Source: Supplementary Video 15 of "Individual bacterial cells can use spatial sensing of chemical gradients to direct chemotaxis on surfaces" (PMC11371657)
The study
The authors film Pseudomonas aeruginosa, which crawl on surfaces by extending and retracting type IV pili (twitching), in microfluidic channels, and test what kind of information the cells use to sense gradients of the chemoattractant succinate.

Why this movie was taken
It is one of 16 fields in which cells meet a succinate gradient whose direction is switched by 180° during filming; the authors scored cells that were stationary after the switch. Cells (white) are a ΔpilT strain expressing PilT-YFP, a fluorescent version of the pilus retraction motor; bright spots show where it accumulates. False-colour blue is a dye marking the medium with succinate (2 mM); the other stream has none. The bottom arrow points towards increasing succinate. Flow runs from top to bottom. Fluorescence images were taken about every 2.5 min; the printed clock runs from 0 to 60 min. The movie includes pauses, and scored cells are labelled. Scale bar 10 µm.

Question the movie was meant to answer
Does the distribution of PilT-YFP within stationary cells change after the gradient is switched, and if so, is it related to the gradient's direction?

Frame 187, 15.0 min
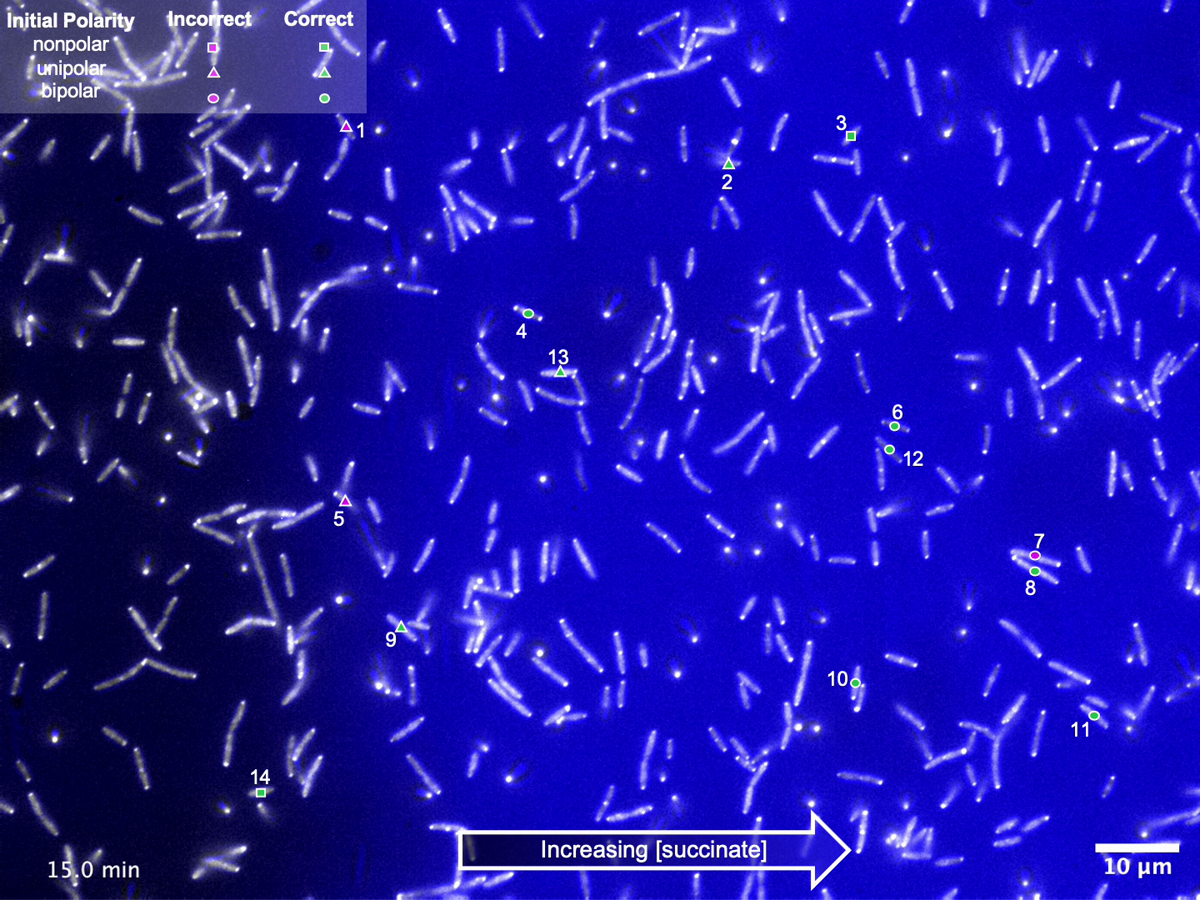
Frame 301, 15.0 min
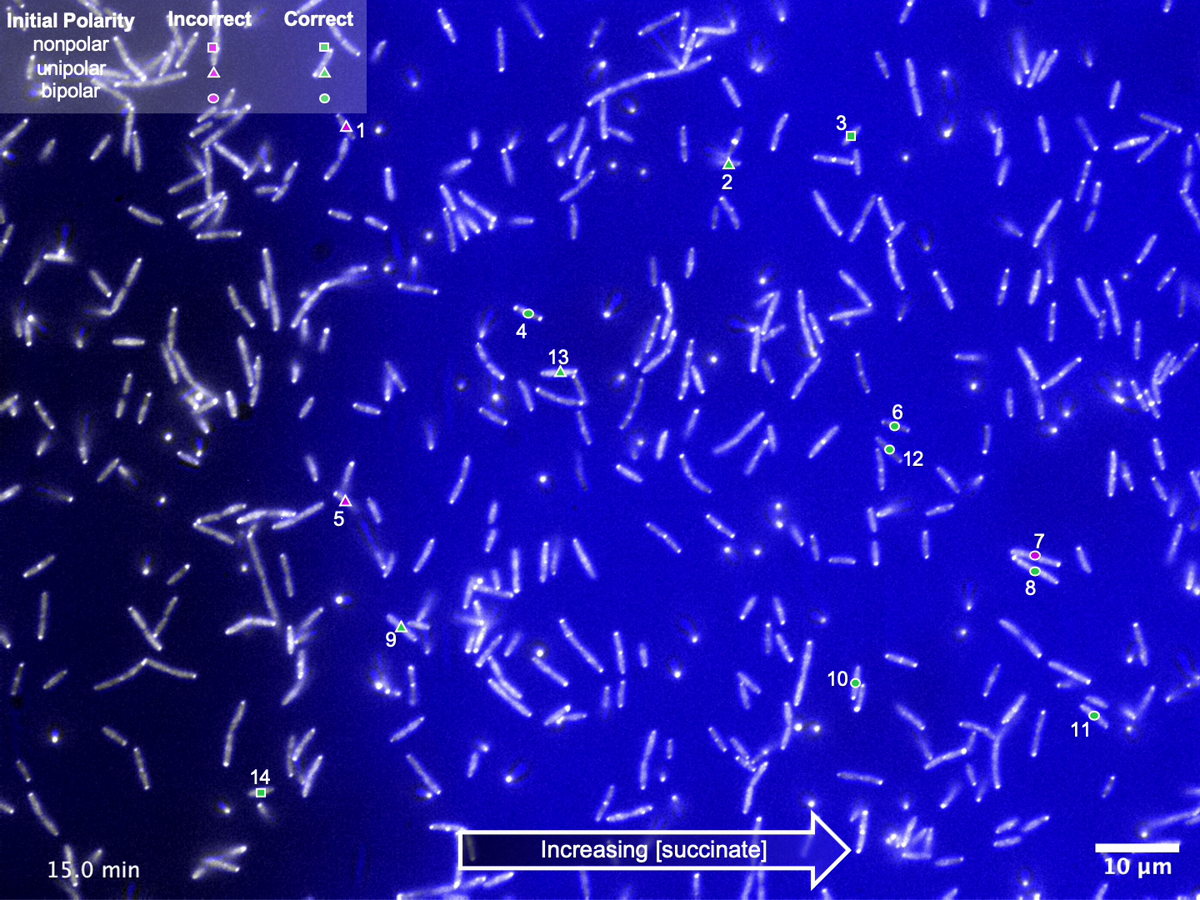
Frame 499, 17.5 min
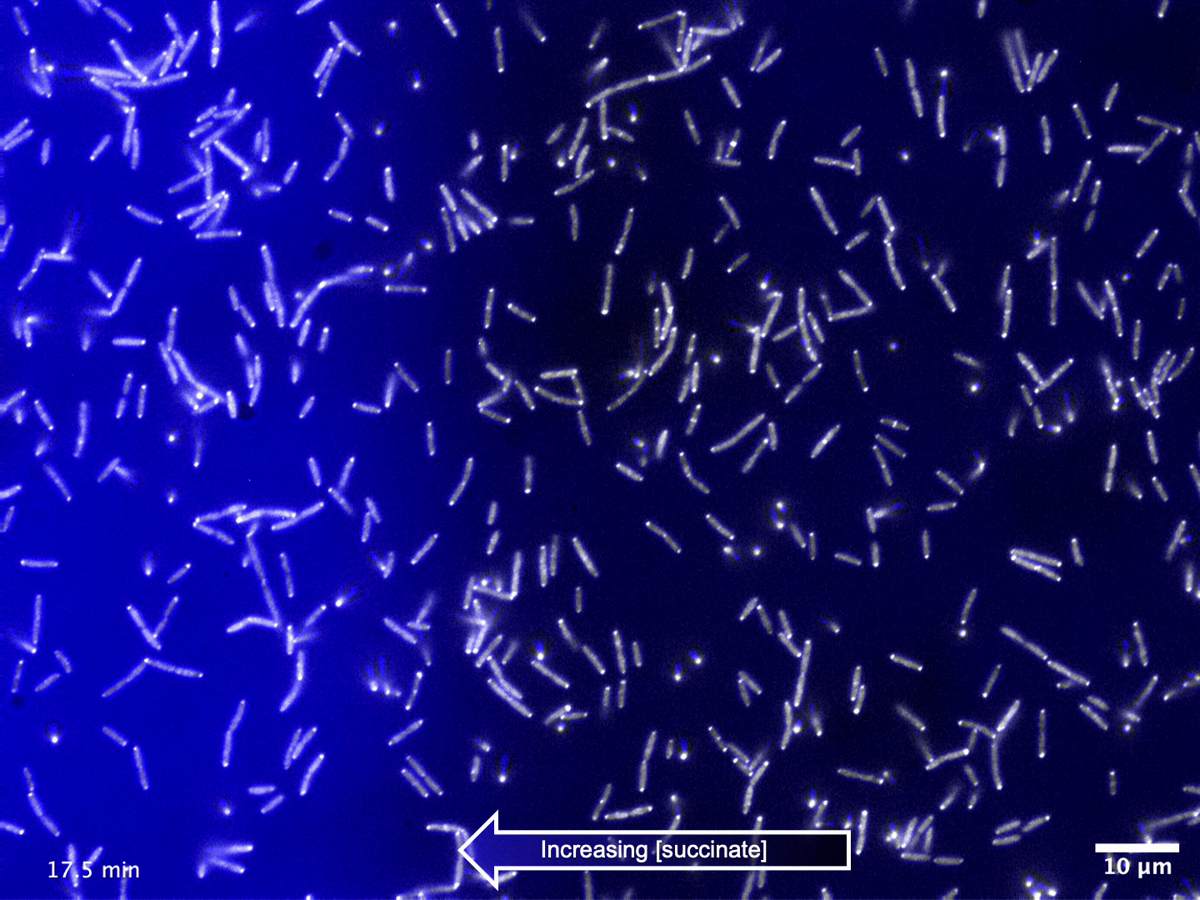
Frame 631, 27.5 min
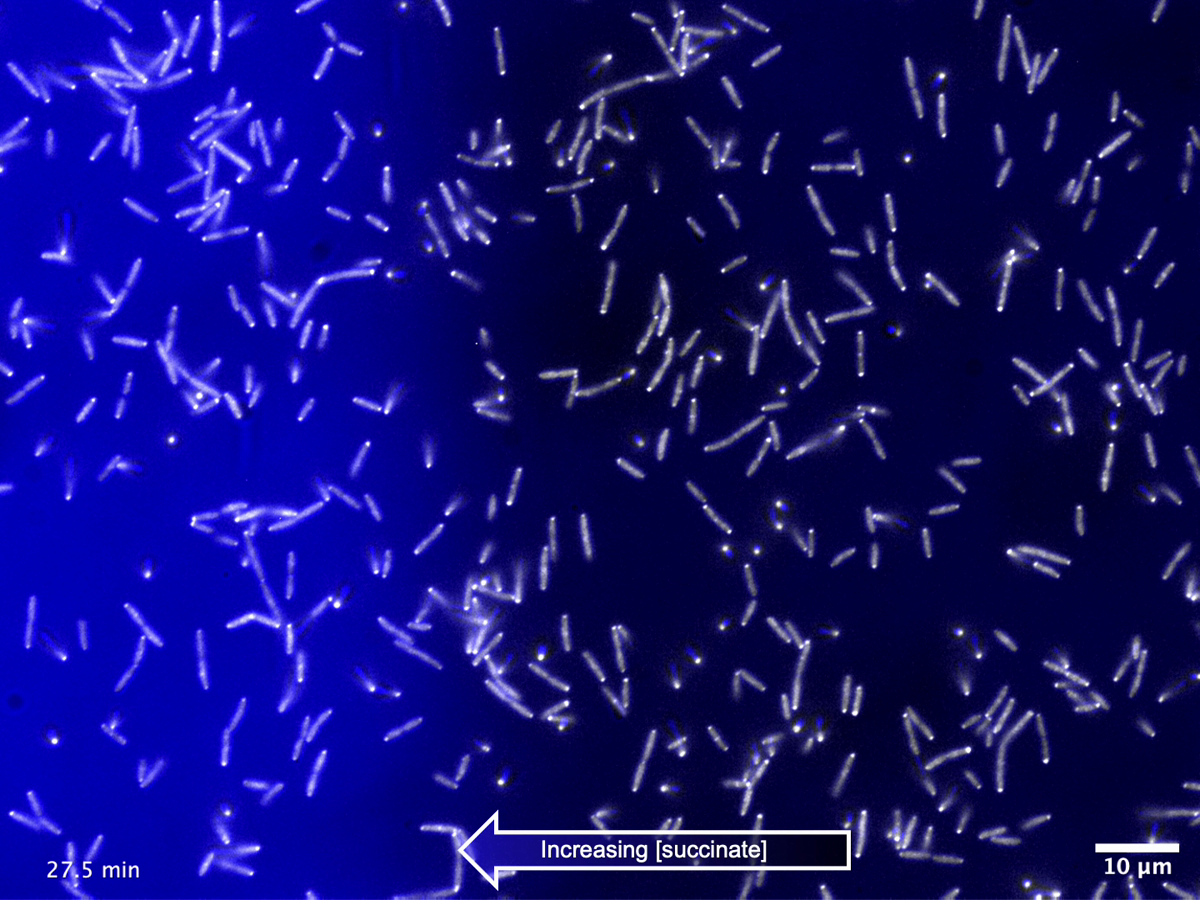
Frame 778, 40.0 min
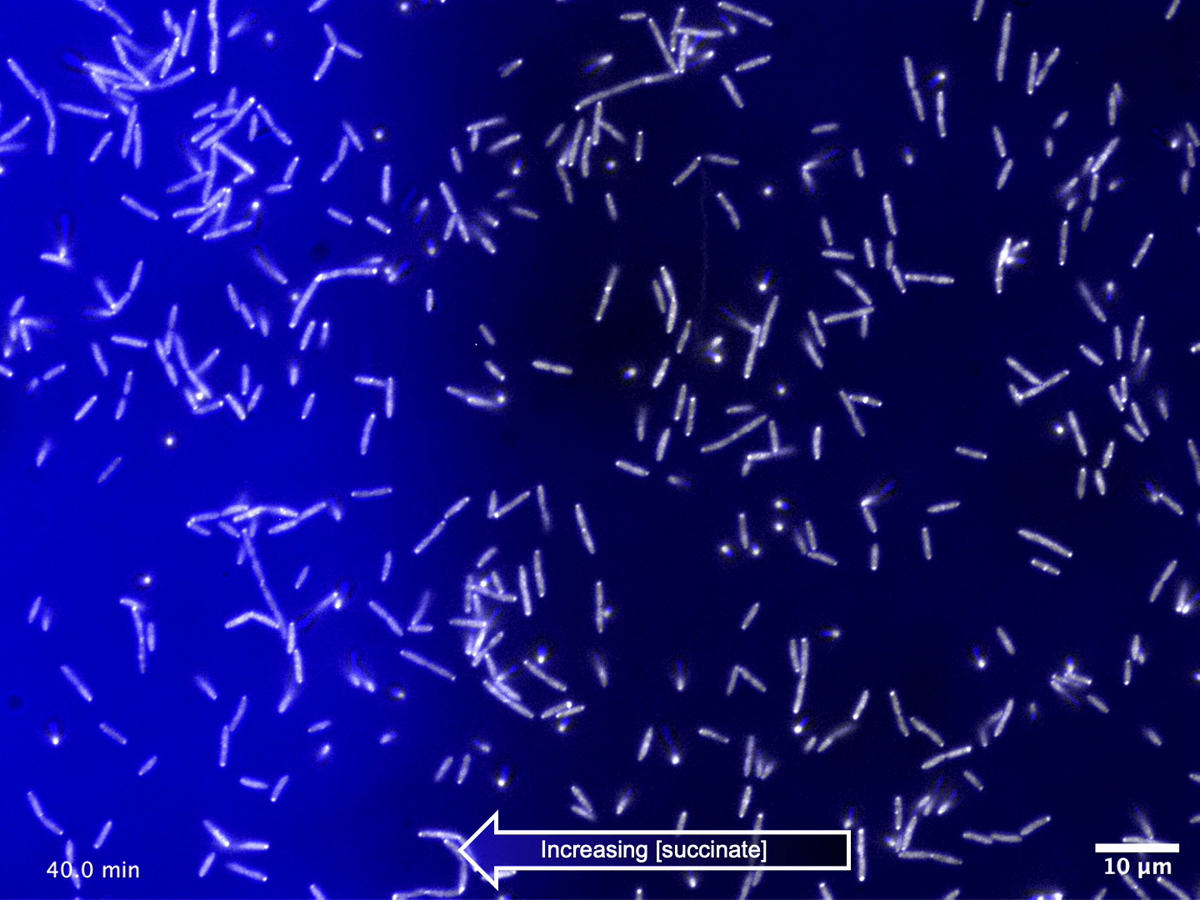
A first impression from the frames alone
Most scored cells polarise PilT toward the new succinate direction whether their local succinate fell or rose. The printed labels mark 11 cells correct and 3 incorrect. By my reading of the dye map, 9 of the 10 cells that lost succinate are marked correct, as is the only clear gainer, cell 14. A rule based only on succinate changing over time should treat losers and gainers oppositely, so a shared direction fits comparison between the two ends of one cell. Cells 4 and 6 favouring the succinate-facing pole and cell 14 doing so modestly could be followed by eye; several others could not be resolved. Limits: only one gainer was scored, the cells were selected because they repolarised, and isolated resting rods showed no mean shift.

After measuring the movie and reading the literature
Resting bacteria re-aim toward succinate after gradient flips
After a food gradient is flipped, resting Pseudomonas cells that the authors scored as re-aiming mostly turned toward the new food side (52 of 63 in the six movies checked), whether local food had fallen or risen; this is the source paper's own plotted result.

Pseudomonas crawling with pili concentrate the retraction motor PilT at the front. Does a resting cell re-aim PilT when a succinate gradient is flipped, and does direction depend on whether local succinate fell or rose?

What went against the finding comes first. Measured without the labels, 44 isolated resting rods in six movies shifted toward the new high side by only 0.020±0.014, not significant. The measure is sound: in moving rods the front pole was brighter in 310 of 344 frame pairs, mean 0.204. Most resting cells therefore did not re-aim strongly. This is compatible with the paper, where 171 of more than 1,000 cells did. Of 63 labelled cells only 20 were measurable: correct ones shifted 0.036±0.021; incorrect ones -0.008±0.047; cell 14, this movie's only gainer, did not shift. Some events are scored from movement, and cell 4 looks like one.

The labels themselves are as described: 11 of 14 correct, nine of ten losers, the single gainer, and one of three slope cells. Drift is below a pixel. In this movie alone the excess is borderline (p=0.057). Across six movies losers are 40/45 and gainers 11/15; the gainers are not significant alone. Only Videos 10 and 5 are individually clear. Cells not initially unipolar are 39/47 correct, so flipping of inherited polarity is not the whole cause.

The interpretation needs correcting. A resting cell with only temporal sensing lacks orientation information, so both sides should be 50:50, rather than opposite. One gainer cannot decide this. Blind scoring, unswitched controls and uniform steps with PilT imaging were not available to me; spatial sensing here is inferred, not shown.

The source paper makes and plots this comparison: 148 v 23 overall; 100/10 for falling and 39/12 for rising succinate in Extended Data Fig. 8, with examples in Figs 3 and 5. Nothing in the finding is new.

One loose end: seven of this movie's 14 scored cells lie 51-80 µm from the interface, where dye is almost flat across a cell, and six are labelled correct. In the four movies with cleaner dye profiles, cells beyond 30 µm are 17/21 correct. The passing front, wider spread of succinate, or scorer expectation could explain this; frames 2.5 min apart cannot separate them. A useful test would be blind scoring against distance, with imaging fast enough to resolve the switch.

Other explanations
1. Scorer expectation: two authors scored manually, movement also counts, gradient direction is visible. Fits the weak label-blind signal; the size of the excess and explicit rules argue against it as sole cause. About 0.12.
2. Flipping of inherited polarity: unipolar cells pointing up the old gradient can only flip to the new high side, and cells already unipolar toward the new leading pole are excluded. Does not explain cells not initially unipolar, 39/47 correct in my count. About 0.08 as main cause.
3. Purely temporal response: predicts 50:50; losers 40/45 speak against. Below 0.05. Temporal change does alter how often and how accurately cells respond: 68% of events are in losers, Fisher p=0.024; my subset 89% v 73%, p=0.21.
4. Drift, bleaching, dye bleed-through: sub-pixel drift, red channel used for polarity, and the pole measure passes its positive control. Not a cause of direction.

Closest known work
PMC11371657 (opened; source paper): same strain, movies and claim, n=171 events split by direction of concentration change. Nothing in the finding is left as new.
PMC12632253 (opened in passages; 2025 review): restates the result and leaves open whether spatial sensing is the sole mechanism.
PMC10519157 (opened in passages): PilG/PilH polarise P. aeruginosa to mechanical, not chemical, signals.
PMC9734745 and PMC5854446 (search results only): twitching toward antibiotics; a model of temporal v spatial sensing.

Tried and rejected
Two scripts returned no output and were rerun. Legend symbols in Video 16 were first counted as cells and removed. Automatic tracking recovered only 20 of 63 labelled cells; crops gave no clean re-scoring of cells 2, 9, 11 or 13. My first report said the pole measure had no positive control; that was run and passed.

